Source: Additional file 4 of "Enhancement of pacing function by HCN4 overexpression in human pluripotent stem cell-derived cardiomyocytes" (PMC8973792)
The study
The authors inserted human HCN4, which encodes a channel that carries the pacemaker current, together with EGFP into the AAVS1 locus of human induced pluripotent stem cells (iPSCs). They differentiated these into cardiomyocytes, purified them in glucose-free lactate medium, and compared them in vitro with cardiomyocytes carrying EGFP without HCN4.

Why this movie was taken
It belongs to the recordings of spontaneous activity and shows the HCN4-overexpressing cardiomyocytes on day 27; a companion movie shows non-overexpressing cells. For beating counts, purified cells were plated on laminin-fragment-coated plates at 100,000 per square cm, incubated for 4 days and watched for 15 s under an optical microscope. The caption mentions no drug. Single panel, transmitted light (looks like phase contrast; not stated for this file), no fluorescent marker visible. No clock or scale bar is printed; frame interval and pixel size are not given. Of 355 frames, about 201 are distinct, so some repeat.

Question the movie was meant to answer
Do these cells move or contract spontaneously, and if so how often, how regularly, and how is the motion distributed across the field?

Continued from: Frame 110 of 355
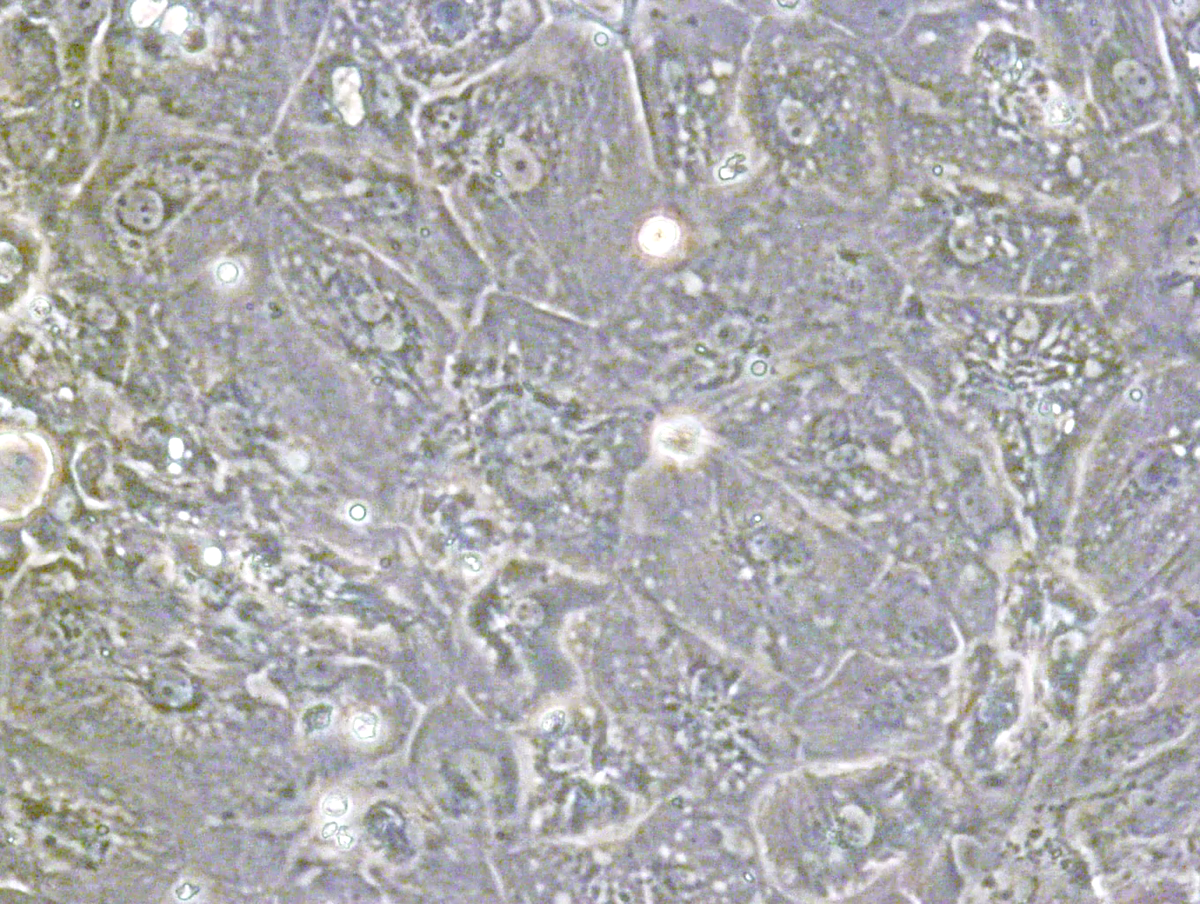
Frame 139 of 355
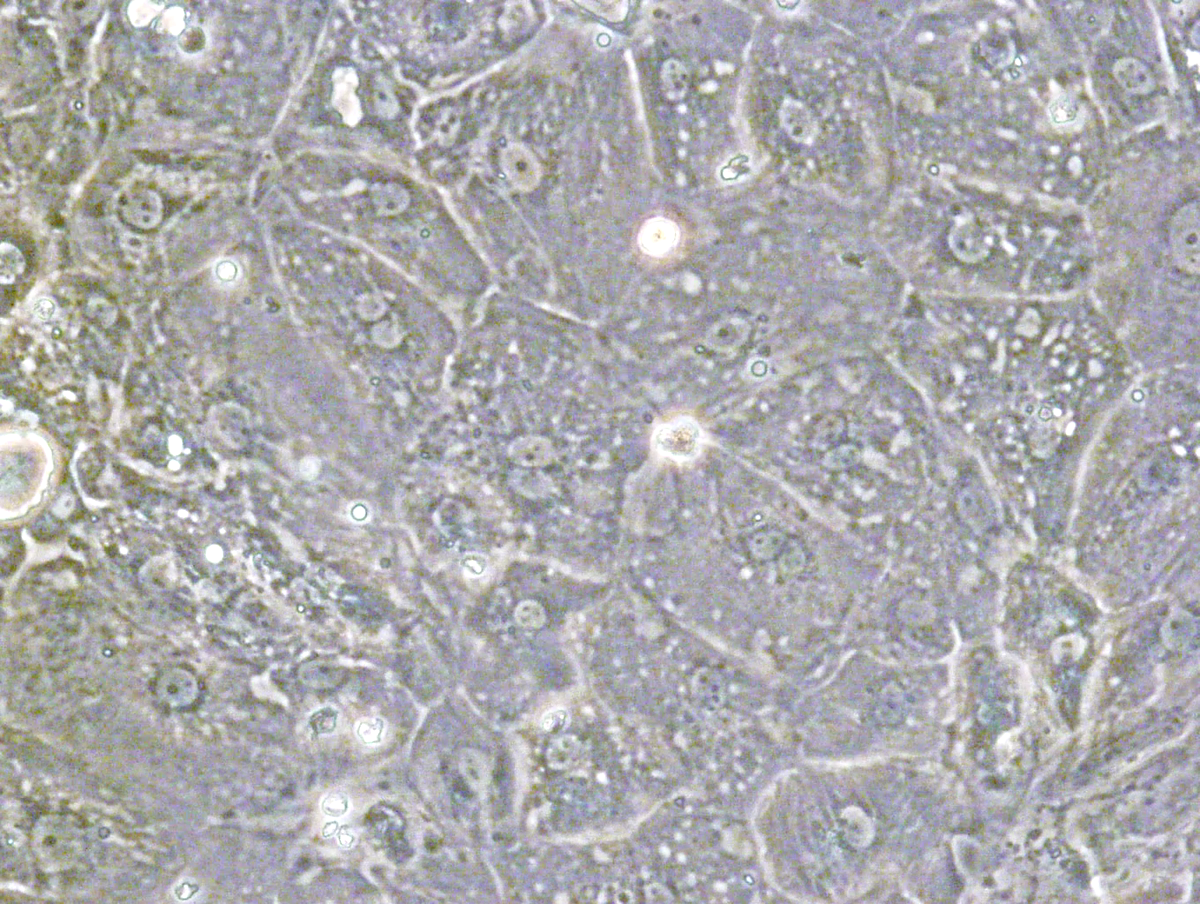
The sheet relaxes from its fourth beat, while its slowest cells only now reach their peak. At frame 116 the lower-central and upper-right cells have scattered their granules, whereas the lower-left oval-nucleus cell, smooth at frame 110, has dark folds on both sides of its nucleus, and the top-edge cell has gathered its granules. Both remain folded at frame 123 and have relaxed by frame 129. The oval-nucleus cell peaked after the granular cells in the earlier beats too. Its smooth look at frame 110, while neighbouring granular cells were fully shortened, suggests that they first stretch it and that it shortens as they let go; delayed excitation and slow excitation-contraction coupling are both possible.

The dark-bodied cell keeps its fold at frame 116, softens at frame 123 and is flat by frame 129. The lower-right cell opens around its nucleus over the same pictures. This repeats the release order of the third beat, so each cell probably has its own steady contraction time course.

No fifth contraction is visible through frame 139, still within the pause expected at about 35 frames per beat.

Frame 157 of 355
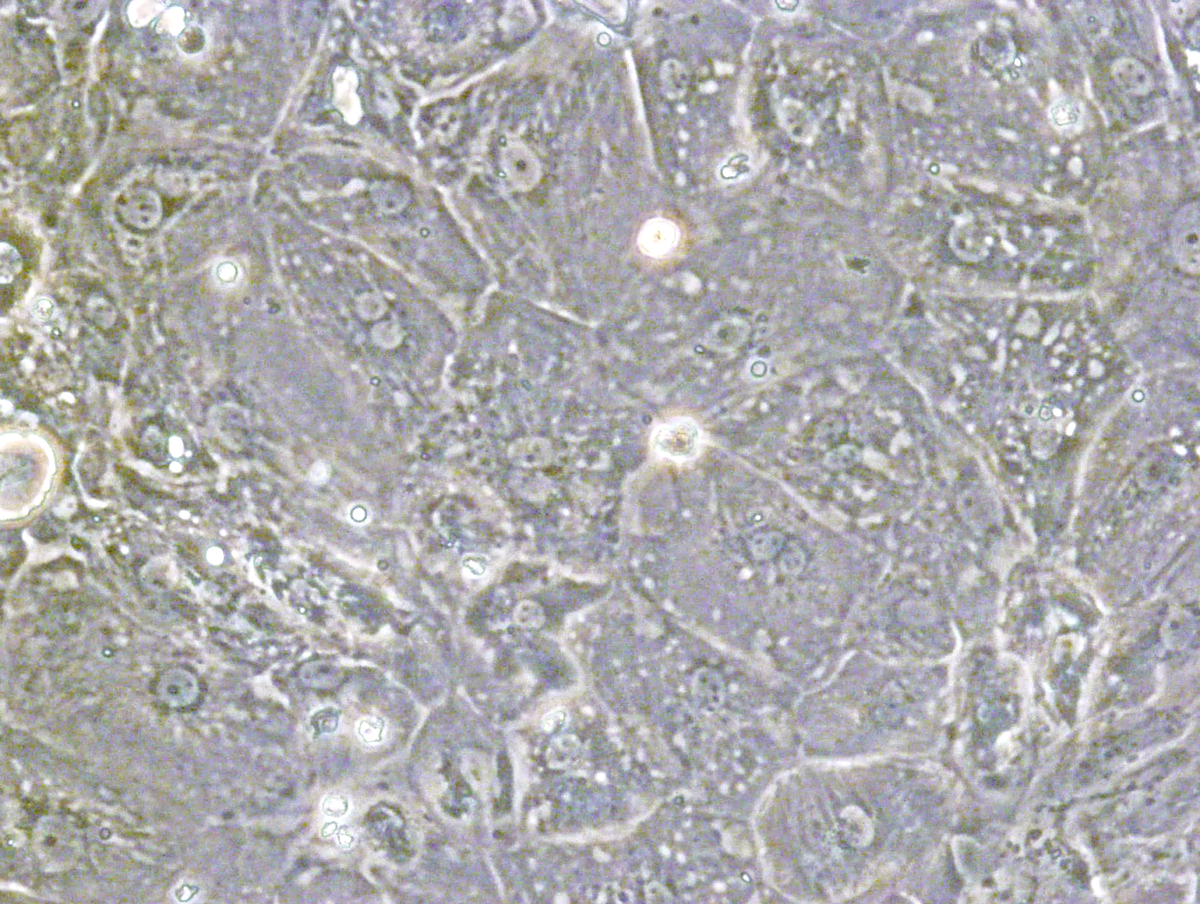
The sheet fires a fifth beat, contracted at frame 142, and shortening again passes through the same stages. Granules bunch in the lower-central and upper-right cells and the dark-bodied cell begins a fold, while the lower-right arched cell still shows an open nucleus with folding only above it. By frame 148 the granules have loosened, the arched cell has folded into bright ridges with the long borders above it pulled toward it, and the dark-bodied cell has folded further along its upper border. The oval-nucleus cell, smooth at frame 142, and the top-edge cell are now folded, and both still are at frame 157.

This pair of pictures closely repeats frames 39 and 46, so the beat was again caught just after onset. The third and fourth beats were first caught later in their course, when the arched cell was already ridged. One constant sequence, in which the arched cell peaks a few frames after the granular cells, explains all of them, without intermittent coupling or a second pacemaking group.

The last two first-contracted pictures are 32 frames apart; a steady interval of about 34 to 36 frames fits every onset from the second beat onward.

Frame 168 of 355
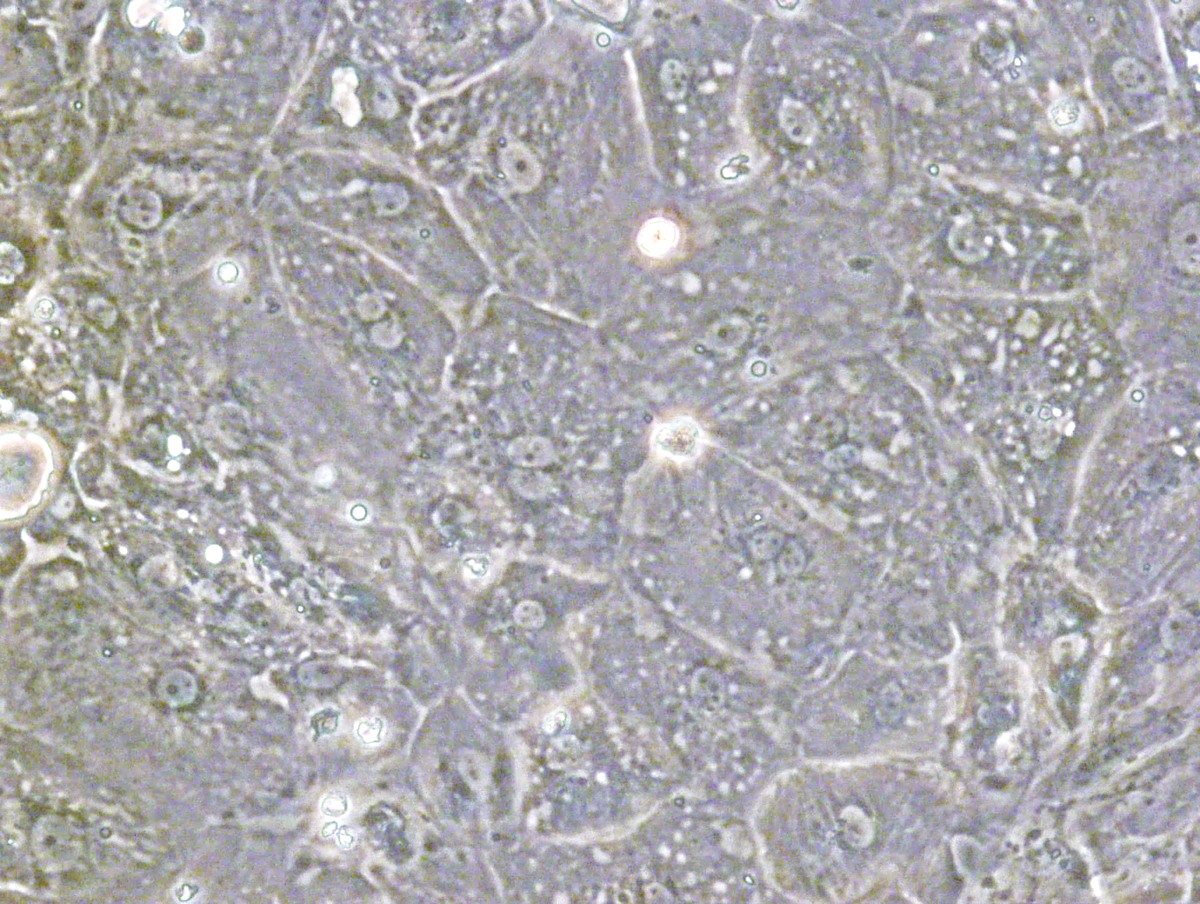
The sheet relaxes from its fifth beat, with the slow cells releasing last. The dark-bodied cell has softened by frame 157, fades further at frame 161 and is flat at frame 168. The lower-right arched cell is nearly smooth at frame 161. The lower-left oval-nucleus cell still carries shallow folds at frame 161 and loses them by frame 168, and the top-edge cell uncovers its nucleus over the same step. By frame 168 the whole field is back at its resting shape.

The dark-bodied cell is flat about 26 frames after the first contracted picture here, against about 19 in the third and fourth beats. That difference is no larger than the gap between pictures, and this beat was caught just after onset, so the cell's calcium clearance and recoil need not have changed. No second excitation is required.

The return to the same resting shape shows that the contractions are fully reversible over these beats, as expected if calcium falls back and titin and adhesions restore length. No sixth contraction is visible by frame 168.

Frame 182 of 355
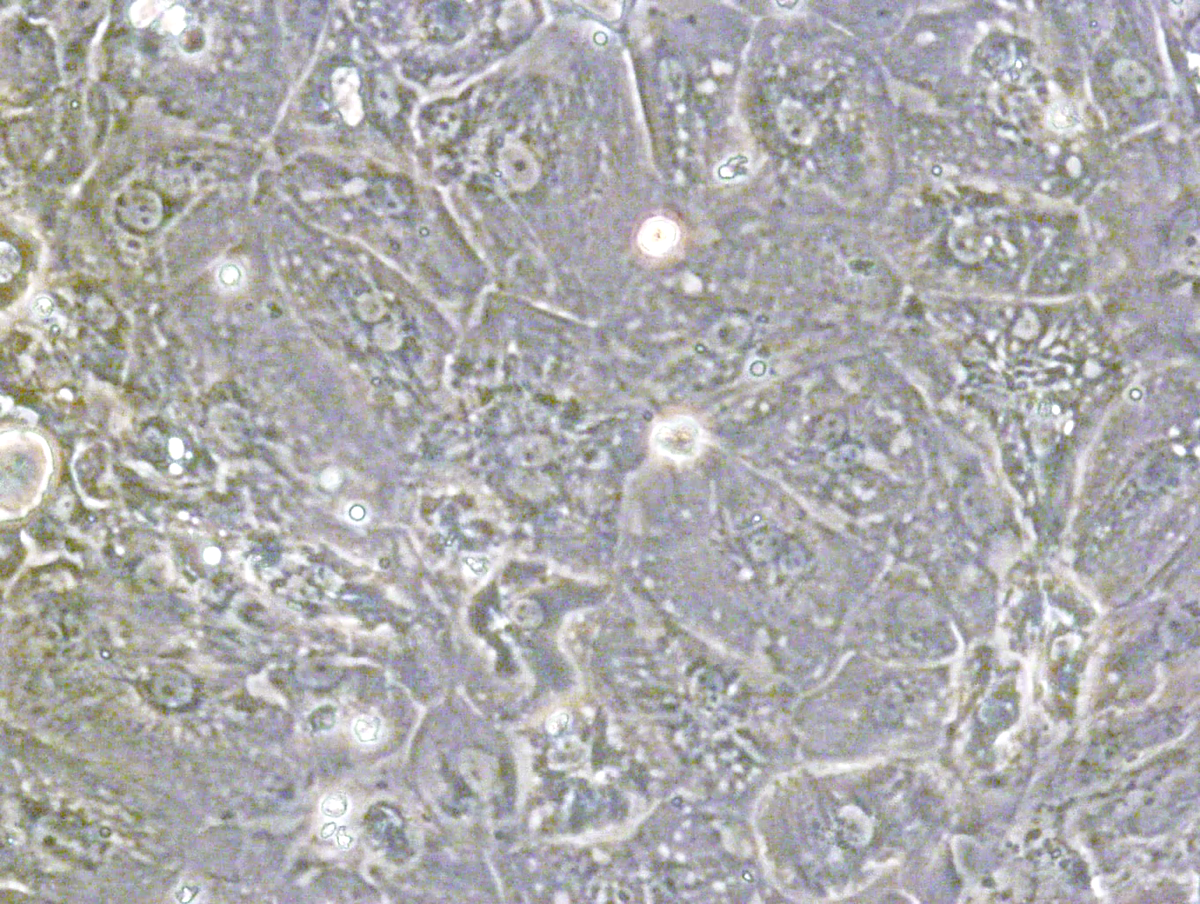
The sheet rests through frame 179, then fires a sixth beat, contracted at frame 180. Granules streak toward the nucleus in the lower-central and upper-right cells and smear along the granular cells at the left, while the dark-bodied cell buckles into deep folds. Movement throughout the field within one picture step again fits excitation passing through gap junctions.

The lower-right arched cell is already in bright ridges and the top-edge cell has begun to gather, while the oval-nucleus cell has not yet folded deeply. This state lies between those caught at frames 110 and 78, so the beat was sampled a few frames after onset. The arched cell's early or late appearance follows the moment of sampling, not the preceding pause.

The first contracted pictures are 38 frames apart, after 32 before. Sparse sampling of a steady beat produces just such a mixture of five and six picture steps, and an interval of about 34 to 36 frames fits all onsets since the second beat. The pacemaking cells therefore show no detectable change of pace.

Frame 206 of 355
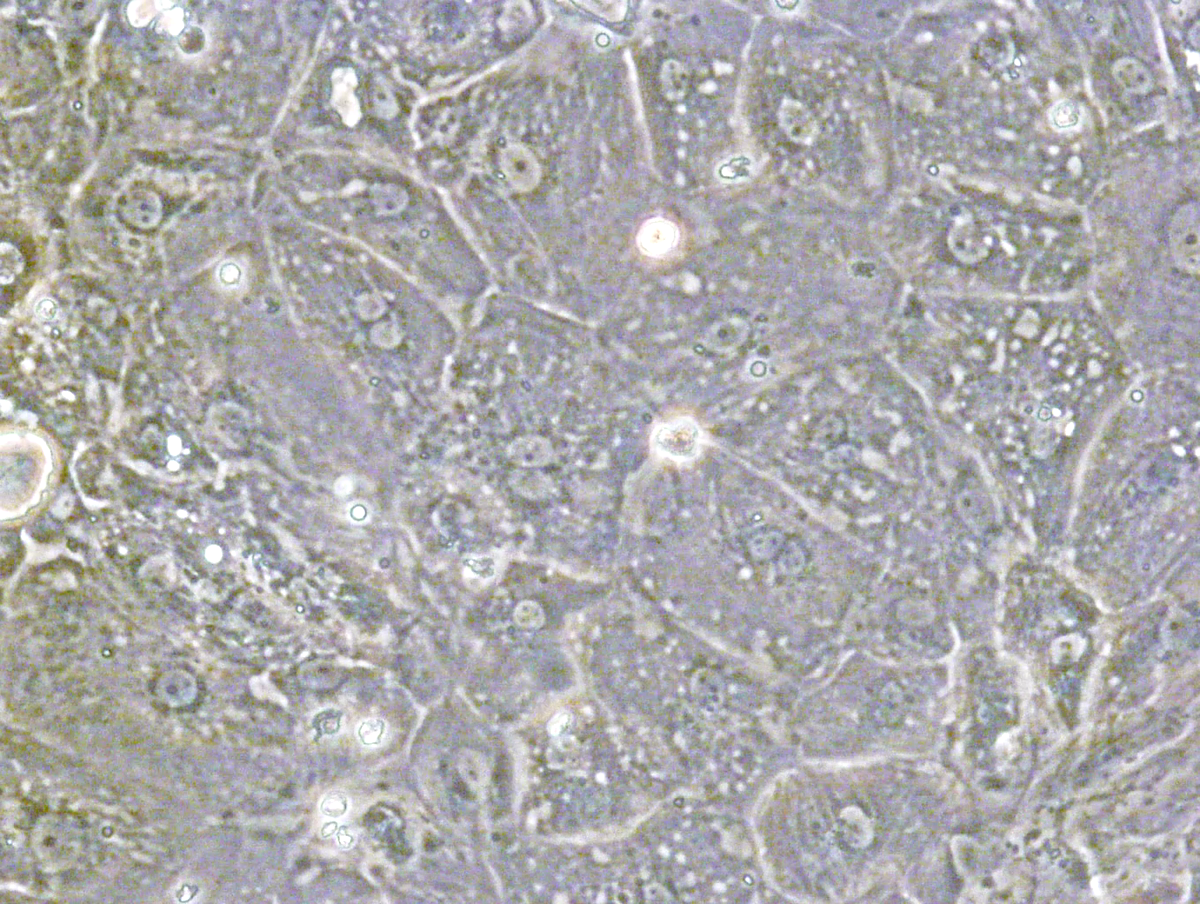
The sheet relaxes from its sixth beat in the now familiar order. At frame 187 the upper-right and lower-central cells have scattered their granules, the dark-bodied cell has softened, and the lower-right arched cell keeps some of its ridges. At frame 193 the dark-bodied and arched cells have opened further, and both are nearly flat at frame 200. The lower-left oval-nucleus cell carries dark folds beside its nucleus at frames 187 and 193, and the top-edge cell is gathered with it; both have relaxed by frame 200. The field stays at rest through frame 206.

The oval-nucleus cell peaks well after the arched cell, so the slow cells do not share one time course. Each probably has its own delay, from weak coupling, slow excitation-contraction coupling or early stretch by faster neighbours. Its prolonged folding does not hold back the adjacent dark-bodied cell, which releases first; direct mechanical restraint between these two is therefore weak.

No seventh contraction is visible yet.

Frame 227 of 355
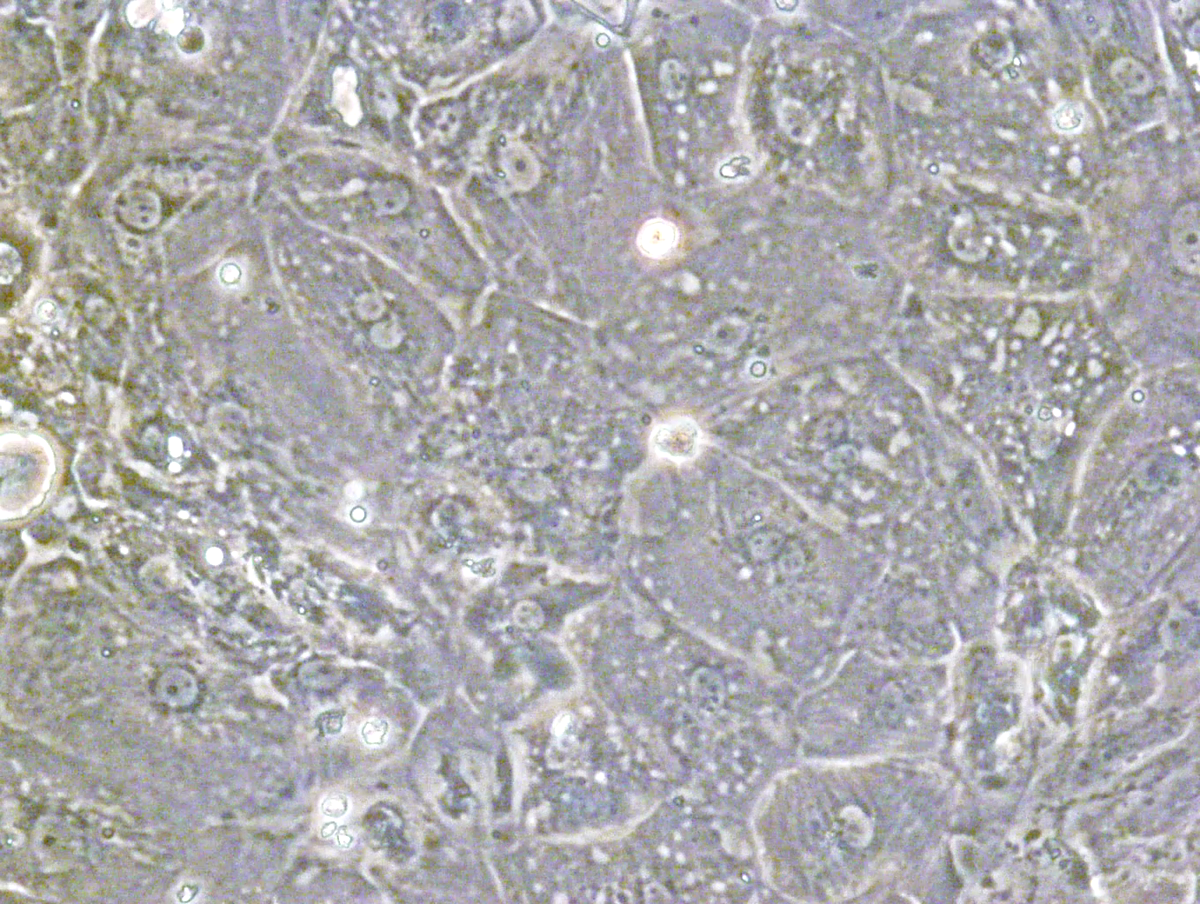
The sheet fires a seventh beat, contracted at frame 212. Granules bunch in the lower-central and upper-right cells and the dark-bodied cell begins a fold, while the lower-right arched cell is only partly folded and the oval-nucleus and top-edge cells are smooth. By frame 219 the granular cells have relaxed, the arched cell is in bright ridges, the top-edge cell has gathered its granules, and the oval-nucleus cell shows dark folds. The dark-bodied cell has folded further along its upper border. At frame 225 it and the arched cell are softening, while the oval-nucleus and top-edge cells still hold.

Two pictures straddle the peak here, so shortening looks like two phases. Across the beats seen so far the intermediate states fill in, and the cells form a graded series: granular cells first, the dark-bodied and arched cells a few frames later, then the top-edge and oval-nucleus cells. The dark-bodied cell's deeper folding is therefore probably one contraction caught before its peak, not a second excitation, though voltage is not seen.

An interval of about 34 to 36 frames still fits every onset since the second beat, so no irregularity is detected.

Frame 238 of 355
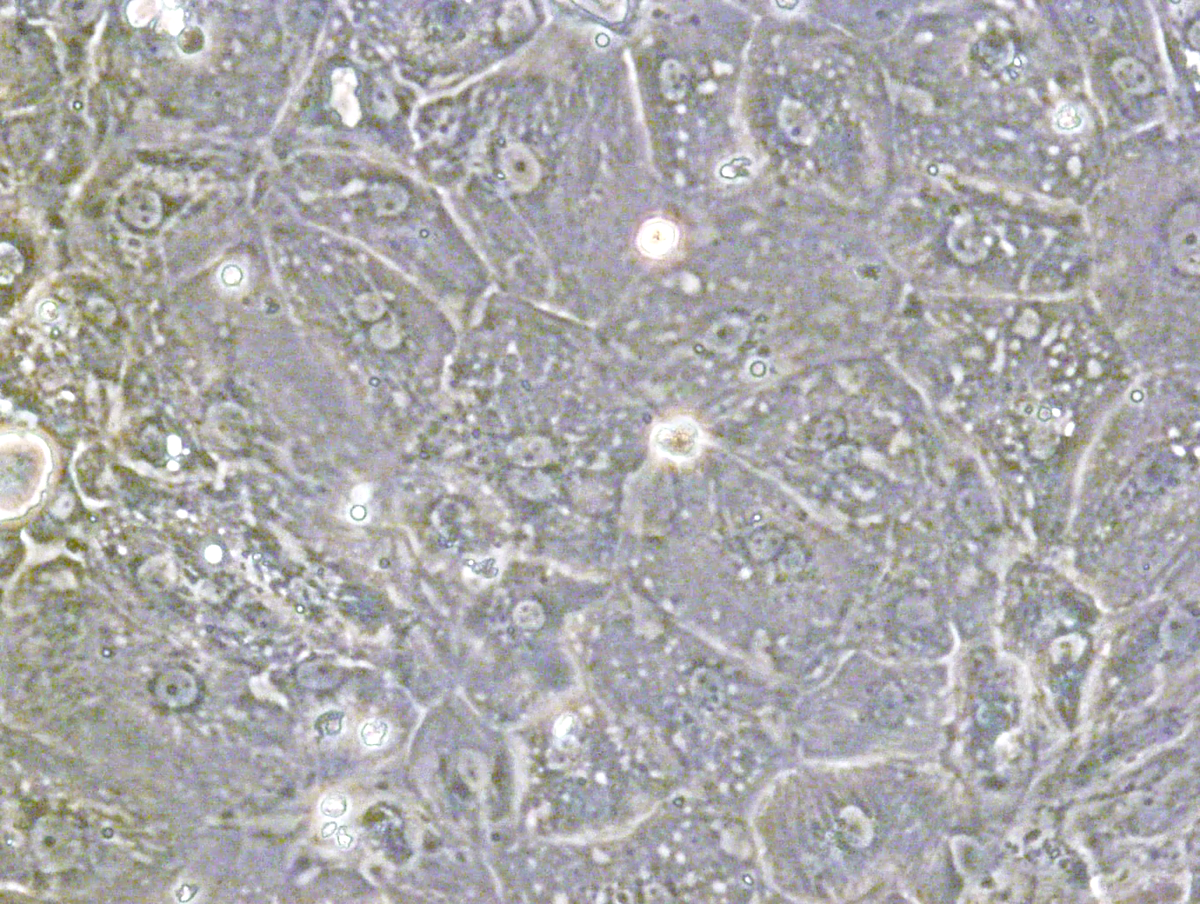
The sheet relaxes from its seventh beat, and the cells that peaked last release last. By frame 232 the dark-bodied cell is nearly flat, though its cytoplasm remains slightly dark, and the lower-right arched cell has opened around its nucleus. The lower-left oval-nucleus cell keeps shallow folds and the top-edge cell has largely spread its granules. By frame 238 all of these cells have returned to their resting shapes.

The dark-bodied cell therefore becomes flat about 20 to 26 frames after the first contracted picture. That matches its earlier beats once the coarse sampling is allowed for, so a single contraction with a steady decay is enough, and neither a restarted calcium transient nor slower clearance is needed. The decay fits calcium removal by SERCA and the sodium-calcium exchanger followed by elastic recoil, but calcium is not measured.

No eighth contraction has begun.

